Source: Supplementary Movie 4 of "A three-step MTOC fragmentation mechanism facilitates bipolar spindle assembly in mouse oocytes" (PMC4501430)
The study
Mouse oocytes lack canonical, centriole-containing centrosomes; their spindle microtubules grow from several acentriolar microtubule-organizing centres (MTOCs). The authors film MTOCs in live oocytes after release from prophase arrest and test which proteins act on them during spindle assembly.

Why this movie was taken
To look at MTOC structure apart from pulling or pushing by microtubules and motor proteins. Both oocytes are in nocodazole, which removes microtubules. Left panel: nocodazole alone. Right panel: nocodazole plus BI 2536, an inhibitor of the kinase PLK1. The signal, shown in grey, is fluorescently tagged Cep192, a pericentriolar material protein marking MTOCs (EGFP-Cep192 in the movie caption; the matching figure legend says mCherry-Cep192). Each frame is a projection of 17 confocal sections, 1.5 µm apart. The printed clock is h:min from nuclear envelope breakdown (NEBD), from -01:20 to 03:10, about 10 min per frame. No scale bar in the frames.

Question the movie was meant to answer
Without microtubules, does MTOC structure change over time around NEBD, and does PLK1 activity make a difference?

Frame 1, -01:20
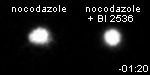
A mouse oocyte builds its meiotic spindle without centrioles. It relies instead on acentriolar MTOCs, assemblies of pericentriolar material in which scaffold proteins such as Cep192 gather the factors that nucleate microtubules. In prophase arrest much of this material typically sits in a few large bodies near the nucleus. It is normally redistributed into many smaller MTOCs around the chromosomes, which helps a bipolar spindle form promptly, although oocytes lacking PLK1 activity can still make one [PMC4319955]. Motors such as dynein and kinesin-5 could pull or push the material apart along microtubules, but kinases could also loosen it from within. Nocodazole removes the microtubule tracks, so any remodelling that persists should be largely intrinsic, and BI 2536 tests whether it needs PLK1, a kinase that regulates pericentriolar material in mitotic cells.

Eighty minutes before NEBD, each oocyte holds its visible Cep192 in one dominant MTOC, so neither has dispersed its material. The MTOC in nocodazole alone is already about a fifth larger in outline and lumpy, with a knobbly edge and a faint skirt on one side, whereas the PLK1-inhibited one is compact, smooth and nearly round. Active PLK1 has been detected on oocyte MTOCs only from about 20 minutes before NEBD [PMC4319955], so the two oocytes probably just differ at the start. Signal saturation hides any internal structure.

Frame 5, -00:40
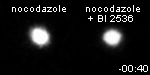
Forty minutes before NEBD, neither oocyte has broken up its MTOC: the Cep192 scaffold still holds together as one body with or without PLK1 inhibition. In nocodazole alone, the MTOC's outline keeps changing, from elongated to broad and rounder at -01:00, then back to its starting size as a tilted oval with a small nub on its edge, so these changes do not build in one direction. The PLK1-inhibited MTOC varies less, keeping its size and ending slightly oval.

The MTOC in nocodazole alone is still roughly a quarter larger in outline than the inhibited one, the same lead it had at the start, so that difference has not grown and says little about PLK1. With microtubules depolymerised, the shifting outline could mean a deformable scaffold, or just an irregular body turning or drifting, seen in projection. Kinase activity is probably still too low to dismantle the scaffold. In other mouse oocytes, active PLK1 was first detected on MTOCs about 20 minutes before NEBD and peaked at NEBD [PMC4319955], but this movie does not measure it.

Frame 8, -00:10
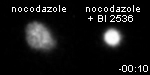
With PLK1 active, the oocyte is now loosening its MTOC from within, before NEBD and without microtubules to pull on it. The Cep192 scaffold first opens gaps toward one side while a dense core remains (-00:30). It then stretches into a patchy, strand-like body, and by -00:10 it is a much broader, dimmer, finely mottled mass. Unlike the earlier shape changes, this expansion builds steadily, so turning or drift cannot explain it. The material has not split into separate MTOCs.

The PLK1-inhibited MTOC stays dense and becomes rounder, which suggests that decondensation needs PLK1. PLK1 probably phosphorylates scaffold components or linkers, weakening the bonds that keep the material packed. Spreading over a larger volume would itself dim Cep192, but some may also be leaving for the cytoplasm; the earlier saturation prevents a tally. Flattening along the nucleus could add to the apparent breadth, and this is one oocyte per condition.

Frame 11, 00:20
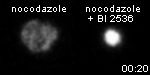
With PLK1 active, the oocyte keeps loosening its MTOC straight through NEBD, with no jump at the moment the envelope opens. The Cep192 mass goes from a finely granular ellipsoid at NEBD to a larger, dimmer body with a somewhat stronger rim ten minutes later. By 00:20 it is coarser, with dark gaps and a notch between two lobes that are still joined. The scaffold is probably now a slack, porous network: many weakened links let it swell, while enough remain to hold it together. The notch could be the start of fragmentation, or just a fold seen in projection.

Continued spreading after NEBD makes flattening against an intact nucleus a weaker explanation, although chromosomes or envelope remnants could still shape the mass.

The PLK1-inhibited MTOC remains dense and compact with only slight edge changes. If the clock follows each oocyte's own NEBD, this oocyte has also resumed meiosis, so NEBD alone is not enough to decondense the MTOC.

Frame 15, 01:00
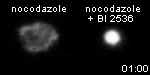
With PLK1 active, the oocyte has largely stopped expanding its MTOC and is now rearranging the loosened scaffold. The Cep192 mass is broadest at about 00:40, a little over twice its footprint before loosening, and has begun to draw back slightly by 01:00. Its outline changes every ten minutes, from a lopsided oval to a tilted ellipse, then a tapered body, then one with blunt corners. The notch I flagged at 00:20 did not deepen into a split, so it was more likely a fold than the start of fragmentation.

Cep192 now lies more along the periphery, around a dimmer, mottled interior, most clearly at 00:40. An evenly filled ball would not project dimmest in its middle, so the scaffold is probably a hollow shell, or a sheet with thickened edges. It might be draped over the chromosomes, which are unlabelled here. Without microtubules, the shape changes may come from the actin-based cytoplasmic activity known to move large inert objects in mouse oocytes [PMC7054987], acting on a pliable network. Decondensation can evidently proceed without microtubules, but separating the pieces probably needs microtubule-based force.

The PLK1-inhibited MTOC stays dense and compact an hour after NEBD, its outline slightly smaller than at 00:20, making a brief delay less likely.

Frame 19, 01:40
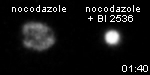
With PLK1 active, the oocyte now holds its MTOC as a loose but connected network that deforms while drawing into a smaller outline. The Cep192 mass passes from a wide oval to a rough triangle with a dim bulge, then a rounded ring with a dense knob. By 01:40 it has a notch on one side and a thin stretch of rim on the other. Its footprint has fallen by about a tenth since 01:00 while its summed signal has hardly changed, so the scaffold has probably contracted, folded or tilted rather than lost Cep192.

The bright rim persists through all these shapes, which favours a shell over a flat sheet, though not decisively. The new gaps may close, as the earlier notch did, and no piece has separated. Residual links probably still bind the scaffold.

The PLK1-inhibited MTOC stays dense, returning to a smooth, round outline after small edge irregularities, and is slowly getting smaller. The inhibitor result suggests PLK1 is needed for decondensation, not that it is enough, since CDK1 and other kinases may contribute.

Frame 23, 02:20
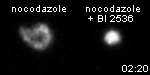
With PLK1 active, the oocyte's loosened MTOC folds and unfolds as one connected network, drawing into a smaller outline without breaking up. By 01:50 the notch in the Cep192 mass has deepened into a cleft between two arms, but by 02:00 it has mostly filled in, leaving a small gap beside one corner. The mass is dome-like at 02:10, then by 02:20 a smaller ring with a dim centre and a blunt tail. The arms and corners suggest a soft gel, since a freely flowing droplet would tend to round up.

The deep cleft argues against the closed shell I favoured; an open cup or curled sheet fits better. The footprint is now about a quarter below its 00:40 maximum, yet the summed Cep192 signal has held steady and some patches have brightened. The material is therefore packed or overlapped into less area rather than lost; partial recompaction, folding and tilting would all do this. Such a pliable scaffold would probably be easy for microtubule motors to stretch and divide, but nocodazole removes their tracks.

The PLK1-inhibited MTOC turns briefly oval at 01:50 and rounds up again, remaining dense more than two hours after NEBD.

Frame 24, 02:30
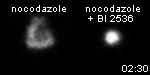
With PLK1 active, the oocyte's MTOC is still deforming as one connected network. Within ten minutes the Cep192 scaffold changes from a ring with a blunt tail to a roughly triangular body, with a dense side and base, a faint forked tip and a thin, dim stretch along the other side. Its long axis has swung by well over 45 degrees without getting longer, so turning explains much of the change: it would carry the tail to the tip and the gap beside the tail to the side that is now dim. Turning in the image plane alone would keep the closed ring and narrow tail, however, so the scaffold has probably also bent or tilted in depth.

The brightest patches of 02:20 have faded, which suggests some overlapping folds have opened, but the footprint has grown only slightly and remains well below its maximum, so partial recompaction is still possible. The weak side fits an open cup or curled sheet. The faint tip remains attached, so loosened material can probably be drawn out without breaking free. Cytoplasmic flow could supply the force, but it is not visible here.

The PLK1-inhibited MTOC remains compact, with a slightly rounder edge.

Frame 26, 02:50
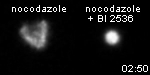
With PLK1 active, the oocyte's loosened MTOC opens along its weakest side while staying in one piece. The dim stretch of 02:30 gives way by 02:40 to a C-shaped Cep192 scaffold with a nearly dark mouth. By 02:50 the scaffold is a V with a pointed base, its mouth facing about a quarter turn away and faint material spanning the space between the arms.

An open cup or curled sheet that turns and bends explains this best: turning would redirect the mouth and bring a thin wall into view, but the change from rounded back to sharp point probably needs bending too. Alternatively, weak links along the thin side may have torn, although the similar cleft at 01:50 mostly filled in. Either way, the arms remain joined at their base, so even a wide opening has not become fragmentation.

The PLK1-inhibited MTOC stays dense and round, showing none of this pliability.

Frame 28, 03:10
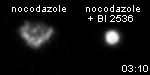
With PLK1 active, the oocyte ends the movie with its MTOC still loose, pliable and in one piece. The Cep192 scaffold keeps its V-shaped form at 03:00, then by 03:10 its arms splay apart, making it wider and shallower, with a faint prong beside one arm's tip. Clumpy material fills more of the space between the arms. This favours a cup whose thin wall is coming into view over the tear I considered at 02:50, though tilting and spreading both fit. The clumps may be small Cep192 clusters held by residual links, possibly precursors of separate MTOCs, but none has detached. Even splayed, the scaffold covers almost 30% less area than at 00:40 with about the same summed signal, so the loosened material has been drawn in or folded, not lost.

The PLK1-inhibited MTOC remains dense and round more than three hours after NEBD, so a simple delay is unlikely. It has nevertheless shrunk steadily since about NEBD, to roughly 70% of its starting footprint, probably by compacting or losing Cep192. Together, the two oocytes suggest that MTOC decondensation is microtubule-independent and needs PLK1 activity, while dispersal into separate MTOCs probably also needs microtubule-based forces. One oocyte per condition, and possible off-target effects of BI 2536, limit that conclusion.

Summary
Mouse oocytes nucleate spindle microtubules from acentriolar MTOCs, whose compact pericentriolar material must be remodelled and distributed. With microtubules depolymerised, this movie isolates changes that do not need microtubule-based pulling or pushing.

At -01:20 each oocyte holds its visible Cep192 in one dense MTOC. With PLK1 active, the outline varies until -00:40, then gaps open at -00:30, and by -00:10 the scaffold is a broad, dim, mottled mass. It keeps loosening through NEBD with no visible jump and is broadest at about 00:40, at a little over twice its starting footprint. Cep192 then lies mostly along the edge of a pliable body that folds, opens and reshapes (01:40, 02:30) while drawing into almost 30% less area, ending as a splayed V at 03:10. No separate MTOC detaches. With PLK1 inhibited, the MTOC stays dense and nearly round throughout but slowly shrinks.

PLK1 probably phosphorylates scaffold components or linkers and weakens their cohesion, while residual links hold the network together. The timing fits: active PLK1 was first detected on oocyte MTOCs about 20 minutes before NEBD and peaked at NEBD [PMC4319955]. Microtubule motors could then stretch and divide the softened material, a step nocodazole blocks here. In the same study's BicD2 movie, an oocyte with BicD2 splits its MTOC into many pieces before NEBD, whereas one with BicD2-CT, used to test the BicD2-dynein interaction, loosens its MTOC into a similar mottled, rimmed body that stays whole through NEBD.

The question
Yes, MTOC structure changes without microtubules. With PLK1 active, the MTOC goes from compact at -01:20 to expanded and mottled at -00:10, and to an open, deformable network at 01:40 through 03:10. With BI 2536 it is still dense and round at the same times, so PLK1 activity appears to be needed for decondensation. Another of the study's movies agrees: a BI 2536-treated oocyte with microtubules also keeps its MTOC compact after NEBD.

The movie answers clearly for these two oocytes, but only partly as a general claim. There is one oocyte per condition, the starting shapes differ, and BI 2536 can have off-target effects. Saturation hides the inside of the compact MTOC. The movie also does not show that PLK1 is sufficient, or which protein it phosphorylates.

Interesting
The loosened MTOC has a bright rim around a dimmer interior (01:40), then an open outline (02:30, 03:10). It may be a cup or curled sheet. I am moderately confident it is not a filled ball, but unsure of its shape or cause. Draping over chromosomes is possible, but the BicD2-CT oocyte's MTOC is already mottled and rimmed before NEBD, so released chromosomes are probably not required. Super-resolution z-stacks with labelled chromosomes would test this.

The scaffold stays connected for over two hours despite large deformations, and its footprint falls after 00:40 while its summed signal stays roughly constant. Residual links probably resist separation (moderate confidence); whether the material recompacts or only folds is open. Nocodazole washout with and without dynein or kinesin-5 inhibition would show whether microtubule forces split it; volume measurements and actin disruption would test what draws it in and deforms it.

The PLK1-inhibited MTOC loses about 30% of its footprint, mostly after NEBD. Its edge moves inward by a similar distance at most brightness levels, which uniform bleaching would not produce, and the other MTOC's signal barely falls after 00:20. It is probably compacting or losing Cep192 (moderate confidence); PLK1 inhibition also lowers pericentrin and γ-tubulin at metaphase spindle poles [PMC4319955]. Unsaturated imaging with a bleaching control, plus FRAP to measure Cep192 exchange, would separate these.

